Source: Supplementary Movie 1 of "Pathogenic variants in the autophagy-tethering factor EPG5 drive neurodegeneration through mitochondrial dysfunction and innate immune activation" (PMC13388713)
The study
The authors compare skin fibroblasts from patients with pathogenic EPG5 variants with fibroblasts from healthy donors, and test mitochondrial function, mitochondrial calcium handling and the location of mitochondrial DNA.

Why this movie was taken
It is the healthy-control recording (control 1 line), to be compared with patient cells. Live cells were co-loaded with three dyes and given 10 µM and then 20 µM histamine, which triggers a calcium signal in the cell. Left panel: TMRM (red; mitochondrial membrane potential, dimmer when potential is lost) merged with PicoGreen (green; DNA). Right panel: mito-Fura-2 ratio (mitochondrial calcium; blue low to red high, range 0-0.85). Single confocal plane. The legend says one frame every 12.5 s; the printed clock runs from 00:00 to 44:46, apparently min:s, over 200 frames (about 13.5 s per frame). The white box marks the same area in both panels; its purpose is not stated. Scale bar 10 µm.

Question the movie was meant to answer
In control fibroblasts, do mitochondrial calcium, membrane potential, mitochondrial shape or the position of DNA signal change after histamine, and if so when and where?

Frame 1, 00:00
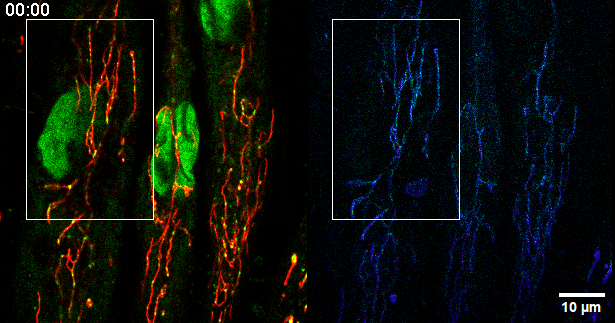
These are skin fibroblasts from a healthy donor, lying side by side, with mitochondria drawn out along each cell's long axis, probably following its microtubules. The respiratory chain keeps the mitochondrial matrix electrically negative, which retains TMRM. Mitochondrial DNA is packed into nucleoids spaced along the tubules.

Histamine is about to test how this network handles calcium. In fibroblasts, it is known to act through H1 receptors and phospholipase C to make IP3, which releases calcium from the ER. Mitochondria close to the release sites take it up through the uniporter, driven by that same membrane potential. A healthy network should take up and then extrude the load; too much calcium can depolarise, swell or fragment it.

At the start, the mitochondria look polarised and at rest. TMRM fills long, thin, sometimes branched tubules, and the mito-Fura-2 ratio is low throughout, slightly higher in some tubules beside and beyond the boxed nucleus. PicoGreen marks the nuclei and small spots, mostly on TMRM-positive tubules, as expected for nucleoids inside mitochondria. A few spots have little TMRM around them; their tubules may lie partly outside this single plane or be less polarised, so they do not by themselves show released DNA.

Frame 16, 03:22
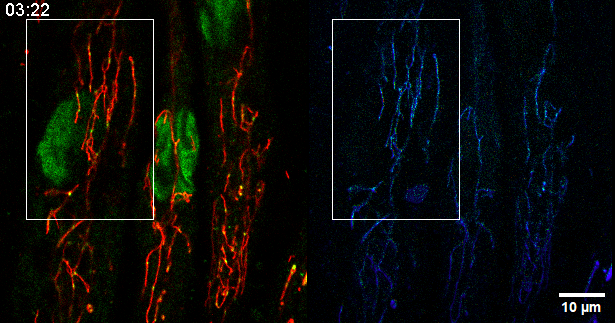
The control cells are still at rest: no histamine label has appeared, and no calcium load has reached their mitochondria. The mito-Fura-2 ratio stays low in every cell, and the tubules remain long and polarised, with no fragmentation or swelling.

The network is not static. Tubule tips and loops bend and shift slightly, most clearly in the cell furthest from the box, as expected from motor transport and ongoing remodelling. Below the boxed nucleus, a small three-way fork changes shape, and by 03:22 it puts out a thin branch about 3 µm long toward a neighbouring tubule. No fission or fusion event can yet be followed with confidence.

TMRM rises and falls repeatedly, peaking at 00:13, 01:07 and 02:28, and does so together in all three cells. Membrane potential would not be expected to change in step in separate cells, so a shared focus or detection change is likelier than hyperpolarisation. Faint segments beside the boxed nucleus look more continuous at 01:07, supporting the idea that some dim stretches lie partly out of plane. PicoGreen also fluctuates in nuclei and nucleoids together, so the weaker spots now do not show mitochondrial DNA loss.

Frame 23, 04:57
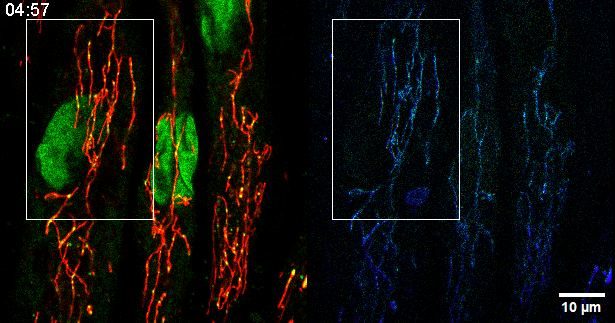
The control mitochondria still hold their potential at rest; no histamine label has appeared and there is no calcium response. The mito-Fura-2 ratio dips at 04:43 and rises slightly at 04:57 in all cells, but it stays in the low range and is too brief and general to call calcium uptake.

The network gains a connection. The thin branch below the boxed nucleus lengthens to about 6 µm by 03:49, meets the end of an oblique neighbouring tubule, and is still joined at 04:57. Motor-driven growth followed by fusion is likely, although the movie cannot show whether the two matrices mix. Over the neighbouring nucleus, a second side branch becomes several micrometres long between 03:49 and 04:03 and persists. The club-shaped tubule end near the boxed nucleus has been broad since the start, so it is not new swelling.

TMRM dims in all cells at 04:03 and recovers by 04:43. PicoGreen does not match it frame by frame, but during this rest period it tends to follow TMRM one frame later. The dyes are probably not sampled at the same moment, so the mismatch does not argue against a focus shift. The clearer PicoGreen spots at 04:57 still lie mostly on TMRM-positive tubules, so nucleoids show no sign of release.

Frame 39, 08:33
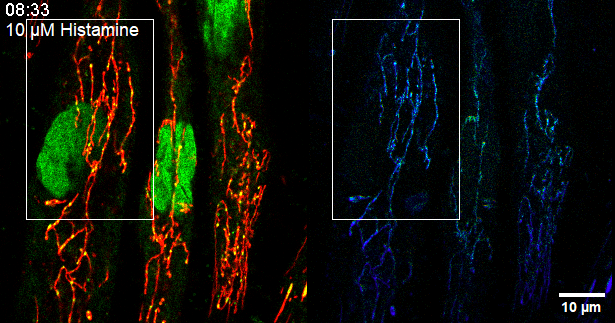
The control cells now have 10 µM histamine, and one cell responds far more than the others. The label first appears at 05:24. In that frame the mito-Fura-2 ratio roughly doubles in the middle cell, from about 0.1 to 0.2 around its nucleus and from about 0.03 to 0.07 in its distal tubules, and most of this rise lasts to 08:33. The boxed and third cells rise only slightly, and their distal tubules stay low. Cells may differ in how much IP3 they make, as HeLa cells do under histamine (PMC3903530), or extrusion may nearly match uptake; a very brief peak could be missed.

TMRM stays high, so calcium entry has not collapsed the potential. The third cell's central strand, smooth before, looks beaded by 05:37 and more kinked by 08:33. Early calcium-linked constriction is possible, but the folds of the middle nucleus also change appearance around 05:24, so the imaged plane probably shifted too. In the box, one lower tubule end becomes hooked by 06:45, and an arched branch persists between two upper tubules; fusion is unproven. PicoGreen spots still lie mostly on TMRM-positive tubules, giving no sign of nucleoid release.

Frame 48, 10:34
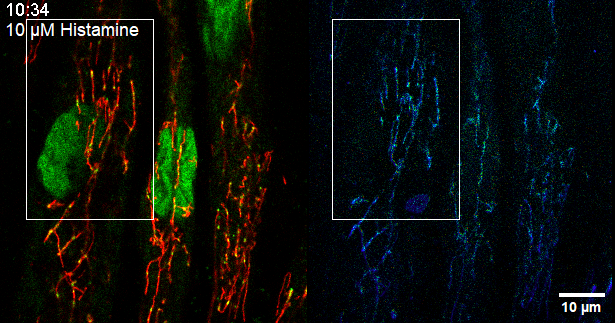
The control mitochondria now retain less TMRM or have partly left the imaged plane, and the second reading is at least part of the explanation. From about 09:27 to 10:34 TMRM fades in all three cells together, most in the boxed cell's upper tubules and in the third cell, least over the middle nucleus. All three nuclei lose PicoGreen over the same period, which loss of membrane potential would not explain. Mild depolarisation cannot be excluded.

The boxed network looks more broken: from about 09:40, long upper tubules become shorter pieces. This could be calcium-triggered fission, but tilting could also hide the connections. The hooked end stays linked to its parent tubule by a dim stretch, and that parent puts out a short side branch by 10:21. Many pieces remain thin and straight, so there is no general swelling.

The middle cell keeps its raised mito-Fura-2 ratio around the nucleus, while the boxed and third cells stay close to their low earlier level, so the response to 10 µM has not spread. PicoGreen spots remain on tubules, some at the ends of pieces, without clear nucleoid release.

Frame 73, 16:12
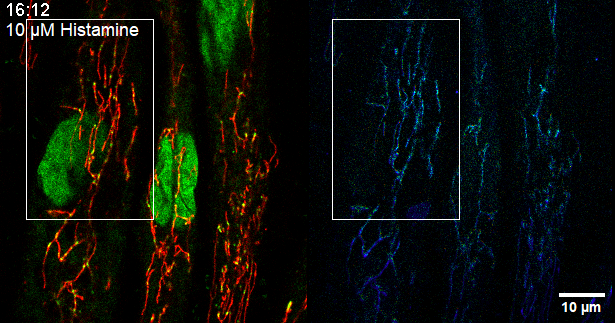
The control mitochondria keep their potential, but one boxed tubule probably divides under 10 µM histamine. The long outer tubule beside the boxed nucleus is pinched at one point from about 12:09 and separated by 13:03. Its ends then move apart while TMRM stays strong on both sides, and they do not rejoin by 16:12, so fission fits better than bending out of the plane. The upper boxed tubules also stay in shorter pieces when TMRM recovers at 11:15, and tubules in the third cell become shorter and more beaded. This is partial fragmentation; calcium could have triggered it, but the boxed cell's mito-Fura-2 ratio has barely risen.

TMRM swings up and down in all three cells together, strong at 11:15, 13:30 and 14:37, which argues against progressive depolarisation. The ratio drops in most cells for one frame at 13:30, probably an instrumental change.

The club-shaped tip below the boxed nucleus narrows into a thin rod by 16:12, so it was probably folded rather than swollen. A side branch reaches out above that nucleus from about 13:30, and a fine tubule lies over it from 14:10. PicoGreen spots mostly remain on tubules.

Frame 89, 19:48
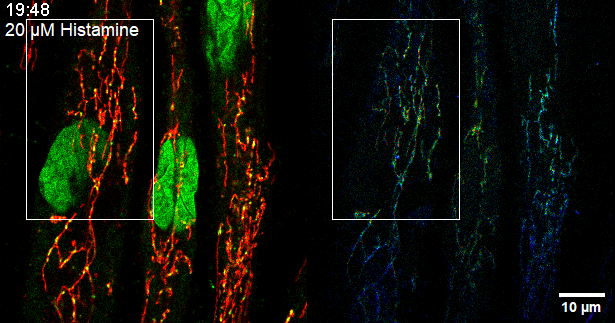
The control mitochondria now take up calcium strongly in every cell. The 20 µM histamine label appears at 17:19. In that frame the mito-Fura-2 ratio rises in the middle cell, and at 17:33, one frame later, it roughly triples in the boxed cell's upper tubules, from about 0.12 to 0.36, and nearly doubles in the upper third cell. Distal tubules also rise but stay lowest. The ratio peaks by about 18:40 and is already falling slightly by 19:48 in the middle cell and beside the boxed nucleus; a dip at 17:46 in several areas is too brief to interpret. The higher dose probably releases more ER calcium, with closer ER contacts or more IP3 receptors near the nucleus. Single high-ratio dots may be noise in a weak signal.

TMRM becomes steady and strong from about 18:27, so this uptake does not collapse the potential that drives it; PicoGreen brightens too, so I do not infer hyperpolarisation.

As calcium rises, boxed tubules become wavier and more beaded, and the side branch above the nucleus shortens into a knobbed stub. This fits calcium-triggered constriction or cytoskeletal change, but no tubule swells generally. PicoGreen spots stand out more yet still lie on tubules, giving no sign of nucleoid release.

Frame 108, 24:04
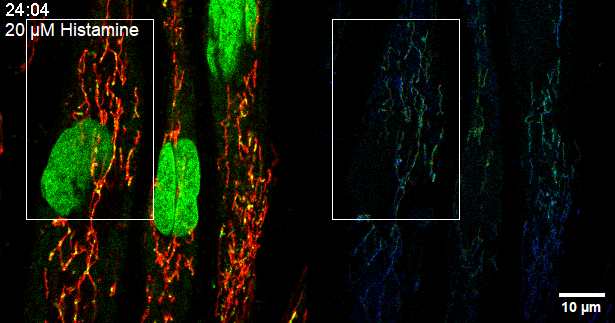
The control mitochondria keep their potential and begin to shed part of their calcium load while one tubule divides. The mito-Fura-2 ratio falls slowly in the middle cell and in the boxed upper tubules but stays above its pre-20 µM level; the upper third cell holds steady. Extrusion is probably overtaking uptake where the rise was largest. Mito-Fura-2 signal weakens in all cells at 24:04, so the small drop in ratio there is uncertain.

Below the boxed nucleus, a long curved tubule thins, breaks between 22:43 and 22:57, and its two ends draw apart. Neighbouring tubules stay bright and TMRM is steady, so this is the clearest fission so far. PicoGreen marks the upper fresh end, suggesting that a nucleoid lies next to the break. Calcium may favour such fission, but the movie does not show its cause.

The boxed network also gains a connection: an arch links two upper tubules from about 21:09 and persists, through fusion or by bending into the plane. Tubules over the middle nucleus fade while the third nucleus enlarges and brightens, so a focus shift probably hides some others by 24:04. There is no general swelling, and PicoGreen spots still lie mostly on tubules, without clear nucleoid release.

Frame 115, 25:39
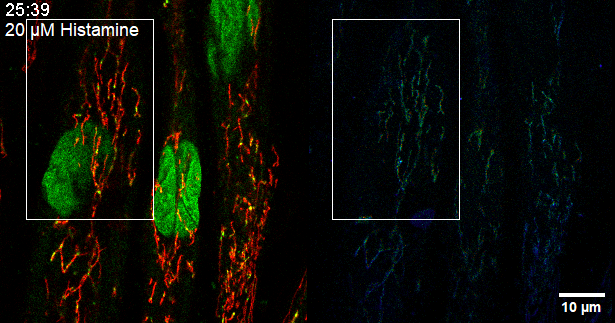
The control mitochondria probably keep their potential and their modest calcium load, while the cells shift relative to the imaged plane. TMRM fades along the long tubule beside the boxed nucleus from about 24:45, and in the upper boxed tubules and third cell mainly by 25:39. Over the same period, TMRM-positive tubules become clearer over the boxed nucleus and reappear over the middle one, whose folds sharpen. Depolarisation would not bring new tubules into view, so this supports the focus-shift reading at 24:04, though some mild local loss of potential cannot be excluded.

The mito-Fura-2 ratio stays intermediate in the boxed upper tubules and lower in distal ones. The signal is weaker, so slow extrusion cannot be judged.

The arch between the upper boxed tubules fades rather than visibly snapping, and the gaps in the long tubules appear as they dim. Neither shows fission; tubules still in focus remain thin, without general swelling. Visible PicoGreen spots still lie mostly on tubules, giving no clear sign of nucleoid release.

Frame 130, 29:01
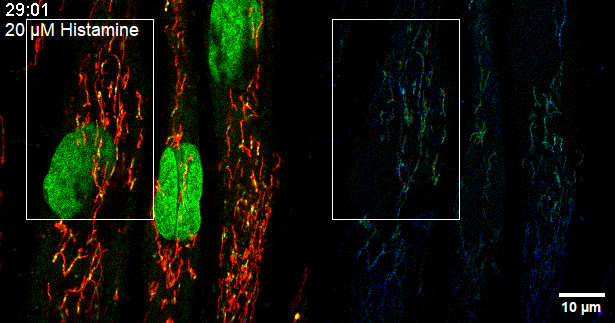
The control mitochondria keep their potential and a modest calcium load nearly 12 minutes after the histamine dose was raised, but the arch between the upper boxed tubules opens. TMRM is strong again by 25:52, which argues against lasting depolarisation at 25:39. It sags once more to 27:40 and recovers, in all three cells together, as expected from focus drift.

The arch is still joined to its stem at 26:46. Its crown comes apart during the next dim spell, and by 28:07 there is a gap that remains at 29:01, when nearby tubules are bright. Fission is therefore likely, although the exact moment is hidden. The curved tubule below the boxed nucleus also stays in two pieces, while the long tubule beside it is continuous again, so that gap was out-of-plane bending.

The mito-Fura-2 ratio stays intermediate in the boxed upper tubules and the upper third cell, and low in distal tubules, falling slowly in the middle cell. It halves in the boxed upper tubules and drops in all three cells for one frame at 28:48 and returns at 29:01; so brief and general a change is probably instrumental. PicoGreen spots brighten along TMRM-positive tubules, giving no clear sign of nucleoid release.

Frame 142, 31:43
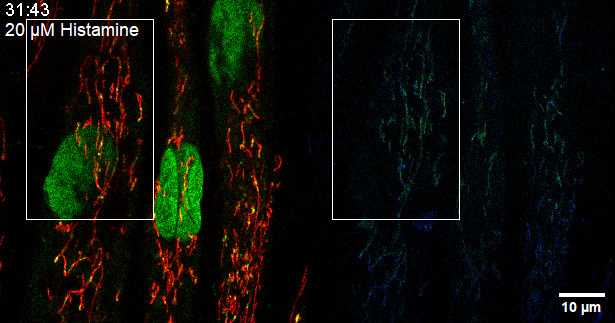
The control mitochondria stay polarised and keep a modest calcium load, with no new response to histamine. TMRM fades gradually to 29:42, recovers in one frame at 29:55, fades again to 31:03, recovers at 31:16, and has faded once more by 31:43. All three cells follow this pattern together, tubules over the middle nucleus least, and mito-Fura-2 signal weakens with it. A slowly drifting focus that is repeatedly corrected fits this better than cycles of depolarisation, though mild local loss cannot be excluded. The mito-Fura-2 ratio stays intermediate in the boxed upper tubules and lower in distal ones; its weaker signal at 31:43 does not show extrusion.

The arch between the upper boxed tubules stays open in the bright frames as well as the dim ones, with a hooked limb on one side and a short remnant on the other. This strengthens the case that it divided. Nearby tubules bend slightly, without swelling.

PicoGreen spots and nuclei fluctuate together, one frame behind TMRM, so the nucleoid brightening at 29:01 was probably a focus or detection effect. Visible spots still lie mostly on tubules, with no clear nucleoid release.

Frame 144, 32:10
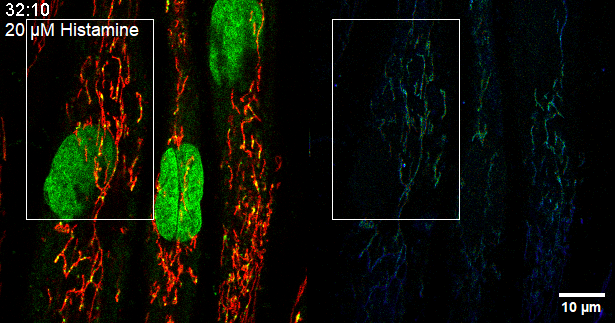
The control mitochondria have not lost their potential: the fading at 31:43 reverses within one frame. By 31:57 TMRM is strong again in all three cells, and mito-Fura-2 signal returns along the same tubules. Recovery of both dyes together in separate cells fits tubules moving back into the plane better than depolarisation and repolarisation, though a brief flicker in potential cannot be strictly excluded.

The calcium load is unchanged. The mito-Fura-2 ratio is still intermediate in the boxed upper tubules and upper third cell and lower in distal ones, so slow extrusion probably nearly offsets continued uptake.

The long tubule beside the boxed nucleus is continuous again by 31:57, so its gaps were not fission. The arch above it is different: its hooked limb and short remnant are both bright at 32:10, yet the gap between them remains, so it stays divided. There is no swelling. PicoGreen recovers in nuclei and nucleoids at 32:10, one frame after TMRM, so this is the same return to focus rather than a change in DNA, and its spots still lie mostly on tubules.

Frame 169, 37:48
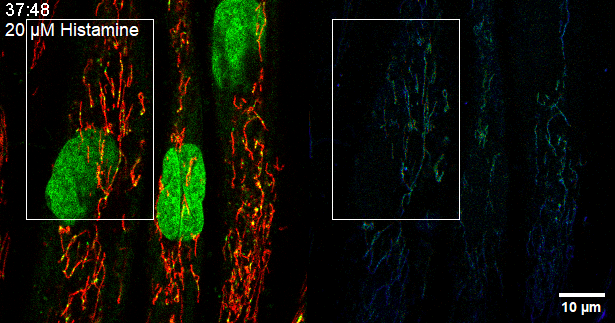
The control network keeps rearranging around the opened arch, while its mitochondria stay polarised and keep a modest, slowly falling calcium load. Between 33:58 and 35:06 the arch's hooked limb straightens into one long tubule. The short remnant on the other side meets a neighbouring piece to form a V by 34:39, then parts from it by 37:21 and comes to lie against a lower tubule. The arch itself does not rejoin. Such brief contacts could be passing touches or short-lived fusions; the movie does not show whether their contents mix.

TMRM sags in all cells around 33:31–33:58 and recovers by 34:25, again without lasting loss. Elsewhere a boxed segment curls its tip into a hook from about 33:04 and almost closes it into a small ring by 36:54. Upper tubules run straighter, without general swelling.

The mito-Fura-2 ratio remains intermediate in upper boxed tubules and low distally, with no new rise accompanying the rearrangement. From 34:39 a PicoGreen spot near the opened arch has little TMRM around it and stays in place. A dim or out-of-plane tubule remnant could explain it, so it does not establish nucleoid release.

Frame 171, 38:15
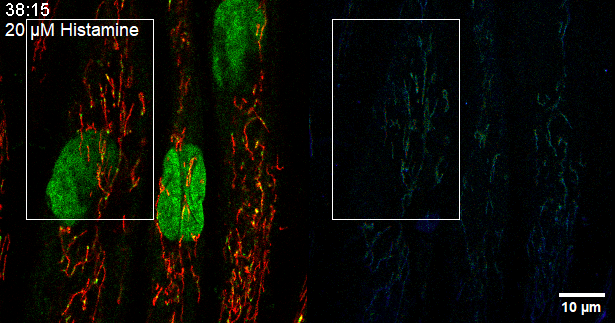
The control mitochondria most likely keep their potential and their modest calcium load while parts of all three cells slip out of the imaged plane again. TMRM is only a little weaker at 38:01, then falls by 38:15 along the long tubule beside the boxed nucleus, in the third cell and in the middle cell's tubules beyond its nucleus, but stays stronger in tubules over that nucleus. PicoGreen fades in all three nuclei in the same frame, which depolarisation alone would not explain, though mild local loss of potential remains possible. The mito-Fura-2 ratio stays intermediate in the upper boxed tubules and low distally; its weaker signal does not show extrusion.

The arch stays open, its pieces unjoined. One PicoGreen spot near it, slightly off the TMRM at 37:48, lies at the tip of a TMRM-positive piece by 38:01 and remains there. That piece is moving, and the two dyes are probably not sampled at the same moment, so the offset does not show DNA outside the mitochondrion. The other spot, which has had little TMRM since 34:39, stays where it was and remains unexplained.

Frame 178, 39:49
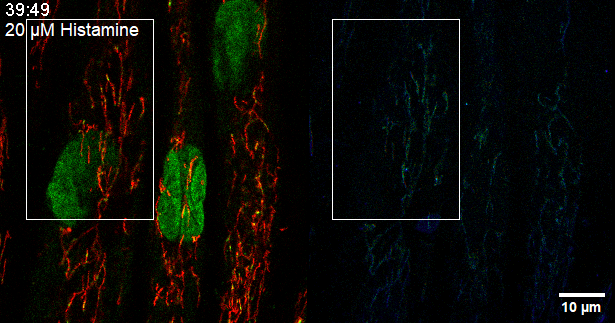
The control mitochondria keep their potential and continue to hold a modest calcium load, with no new response to histamine. TMRM returns across all three cells at 38:28, together with mito-Fura-2 signal and nuclear PicoGreen, so the weakening at 38:15 was not lasting depolarisation. It then fades again by 39:49 along the long tubule beside the boxed nucleus and in the other cells, with one partial recovery at 38:55, while tubules over the middle nucleus stay stronger. All three nuclei also lose PicoGreen, so a slow shift out of the plane is the likelier cause, though mild local depolarisation remains possible.

The mito-Fura-2 ratio is still intermediate in the upper boxed tubules and lower distally; its weaker signal by 39:49 cannot show extrusion.

The network keeps bending rather than breaking up. Below the boxed nucleus, a thin oblique tubule appears to bridge two neighbours by 39:49, by extension or by entering the plane. The opened arch shows no clear rejoining. PicoGreen spots weaken along with the nuclei and mostly stay on tubules, giving no sign of nucleoid loss or release.

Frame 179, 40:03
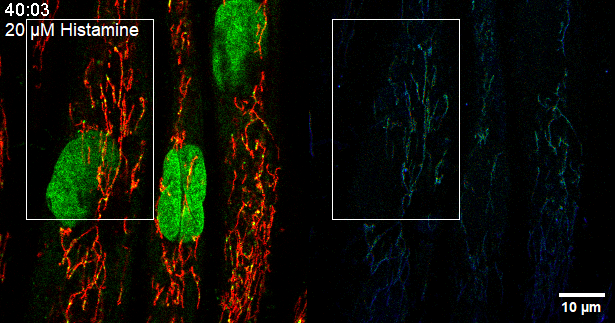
The control mitochondria have kept their potential: the fading that built up to 39:49 reverses within one frame. TMRM strengthens in all three cells, and the long tubule beside the boxed nucleus is continuous again, so its gaps were not fission. PicoGreen also rises in every nucleus, including the middle one, whose tubules had hardly faded. Tubules returning to the plane explain part of this, but a general detection change probably contributes; repolarisation alone would not brighten nuclear DNA.

The calcium load looks unchanged. The mito-Fura-2 ratio, now clearer, is still intermediate in the upper boxed tubules and low distally, so the weaker signal at 39:49 was not extrusion.

The oblique tubule below the boxed nucleus persists, while the opened arch shows no clear rejoining. Two PicoGreen spots above the boxed nucleus stand out at or beside tubule ends with little TMRM, probably nucleoids in dim or tilted tips; they do not establish release.

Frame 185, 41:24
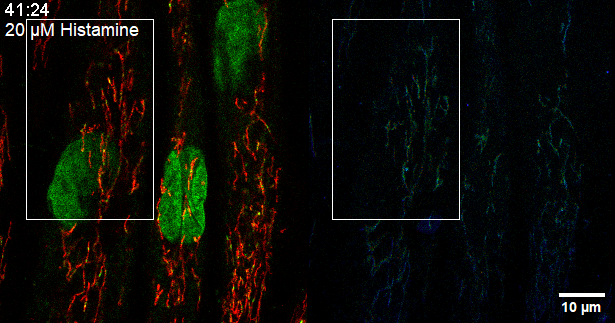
The control mitochondria probably keep their potential and modest calcium load while parts of the cells again leave the imaged plane. TMRM is steady until about 40:30, then fades, fastest between 40:57 and 41:24, along the long tubule beside the boxed nucleus and in the other two cells. Tubules over the middle nucleus stay stronger, while all three nuclei lose PicoGreen. This repeats the gradual fade before 39:49, which reversed in one frame; a slow focus drift with abrupt correction fits both better than cycles of depolarisation, though mild local loss remains possible.

The mito-Fura-2 ratio stays intermediate in the upper boxed tubules and low distally, with no new response; its weak signal cannot show extrusion.

The oblique tubule below the boxed nucleus no longer reaches its neighbour by 40:30, while TMRM is still strong, so that bridge was a brief contact or a passing overlap. Gaps in the long tubule appear only as it dims, so they do not show fission, and there is no swelling. PicoGreen spots near the opened arch fade with the rest. Around 40:43 one sits at the end of a faint TMRM arc, suggesting a nucleoid in a dim tubule rather than released DNA.

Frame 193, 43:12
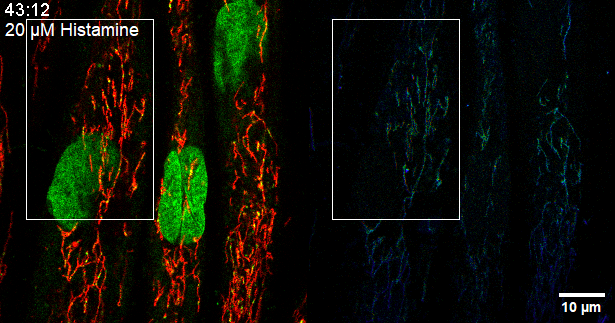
The control mitochondria still hold their potential 26 minutes into 20 µM histamine. TMRM recovers much of its loss in one frame at 41:37, sags again to about 42:18, then climbs steadily across all three cells to 43:12. The long tubule beside the boxed nucleus is again clearly continuous, so its gaps were not fission. PicoGreen rises in every nucleus during the final recovery, so a return to the plane explains this better than repolarisation. The first step fits an abrupt focus correction; the later climb is slower.

The calcium load persists: the mito-Fura-2 ratio is intermediate in the upper boxed tubules and low distally, with no new rise. It drops in all cells for the single frame at 41:37 and returns at once, probably an instrumental change.

An arched tubule beside the opened arch reappears as TMRM strengthens, with the long-lived PicoGreen spot just beyond its tip, consistent with a nucleoid in a tilted end; rejoining of the arch is not shown. Below the boxed nucleus, the oblique tubule shortens into a rounded end by 43:12, perhaps a folded tip or local swelling, while its neighbours stay thin.

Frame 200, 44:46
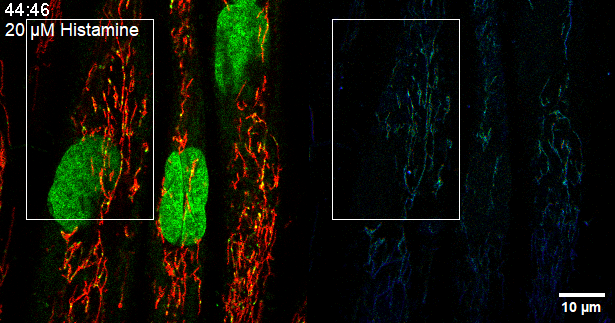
The control mitochondria end the recording polarised and still carrying a modest calcium load, but one tubule probably divides. Beside the boxed nucleus, toward the middle cell, an oblique tubule is continuous at 43:25. By 43:52 it is two pieces, which move apart to 44:46. The lower piece draws back toward a knobbed clump already present at its base, and the upper becomes a small fragment with a PicoGreen spot on it. TMRM in neighbouring tubules stays strong and the gap also appears in mito-Fura-2, so fission followed by recoil is plausible, although a stretch bending out of the plane could look the same. The spot's position suggests that the fragment kept a nucleoid, not that DNA was released. Nearby, a thin tubule grows down from the upper network and appears to meet a side branch at 43:52 and again at 44:46.

The mito-Fura-2 ratio remains intermediate in the upper boxed tubules and low distally, with no general rise around the break. In the boxed cell it is below its peak but about twice its level before 20 µM; around the middle nucleus it has nearly returned. About 27 minutes into 20 µM histamine, these cells therefore show prolonged, uneven uptake with local fission and remodelling, but no lasting depolarisation, general swelling or clear nucleoid release.

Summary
These healthy fibroblasts use their respiratory chain to keep mitochondria polarised. Histamine is known to release ER calcium through IP3, and that polarisation then drives calcium uptake. At rest (00:00–05:10), the tubules were long, TMRM-positive and low in calcium. After 10 µM (label from 05:24), the mito-Fura-2 ratio about doubled in the middle cell and stayed raised, but barely changed in the others. After 20 µM (label from 17:19), it rose in the middle cell at once and in the boxed and third cells by 17:33, about threefold in the boxed upper tubules. It then fell slowly, probably as extrusion overtook uptake: it nearly returned around the middle nucleus but stayed about twice its earlier level in the boxed upper tubules at 44:46. TMRM faded repeatedly but recovered, in step in all three cells and often with mito-Fura-2 and nuclear PicoGreen, so focus or detection shifts explain this better than depolarisation. Tubules became beaded and some divided: an outer boxed tubule by 13:03, a curved one by 22:57, probably an arch by 28:07 and an oblique one by 43:52. PicoGreen spots mostly stayed on tubules.

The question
The movie answers this partly. Mitochondrial calcium rises at 05:24 in the middle cell and in every cell at 17:19–17:33, most near nuclei and in upper boxed tubules, less distally. Weakening dye signal, including a sudden drop at 24:04, could bias the later decline, so its size is less certain than the onset. Lasting depolarisation is not seen: TMRM is strong at 29:01 and 44:46. Shape changes: more and shorter pieces are visible from about 11 minutes, roughly 1.5 to 2 times as many in the upper boxed and distal regions, although tilting adds some. There is no general swelling into rings of the kind seen in the patient recording. A histamine effect on shape is unproven without an untreated recording. DNA shows no clear release: over 90% of PicoGreen spots lie on or beside TMRM throughout, and the few others could lie in dim or out-of-plane tubules. One plane and 13.5 s sampling miss brief or hidden events.

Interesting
1. Perinuclear mitochondria have a higher ratio than distal ones, before as well as after histamine. They may have more ER contacts, IP3 receptors or uniporter. I am moderately confident in the gradient, less in its cause; uneven dye or background could contribute. Test with an ER–mitochondria contact reporter, fast cytosolic and mitochondrial calcium imaging, and uniporter knockdown.

2. The middle cell responds clearly to 10 µM while its neighbours need 20 µM. Cells may differ in IP3 production, as HeLa cells do under histamine (PMC3903530). I am confident in the difference here, but three cells cannot show how common it is. Test with an IP3 sensor and stepwise histamine doses in many cells.

3. Nucleoids often sit at tubule tips or fresh ends, as at 22:57 and 43:52. In other cells, nucleoids carried in growing tubules mostly end at the tip (PMC7478960), and in yeast, ER-linked division helps distribute mitochondrial DNA (PMC3654481), so breaks may do so here. Confidence is low in one plane. Test with fast volumetric imaging of TFAM, DRP1 and a matrix marker, comparing break positions with chance.

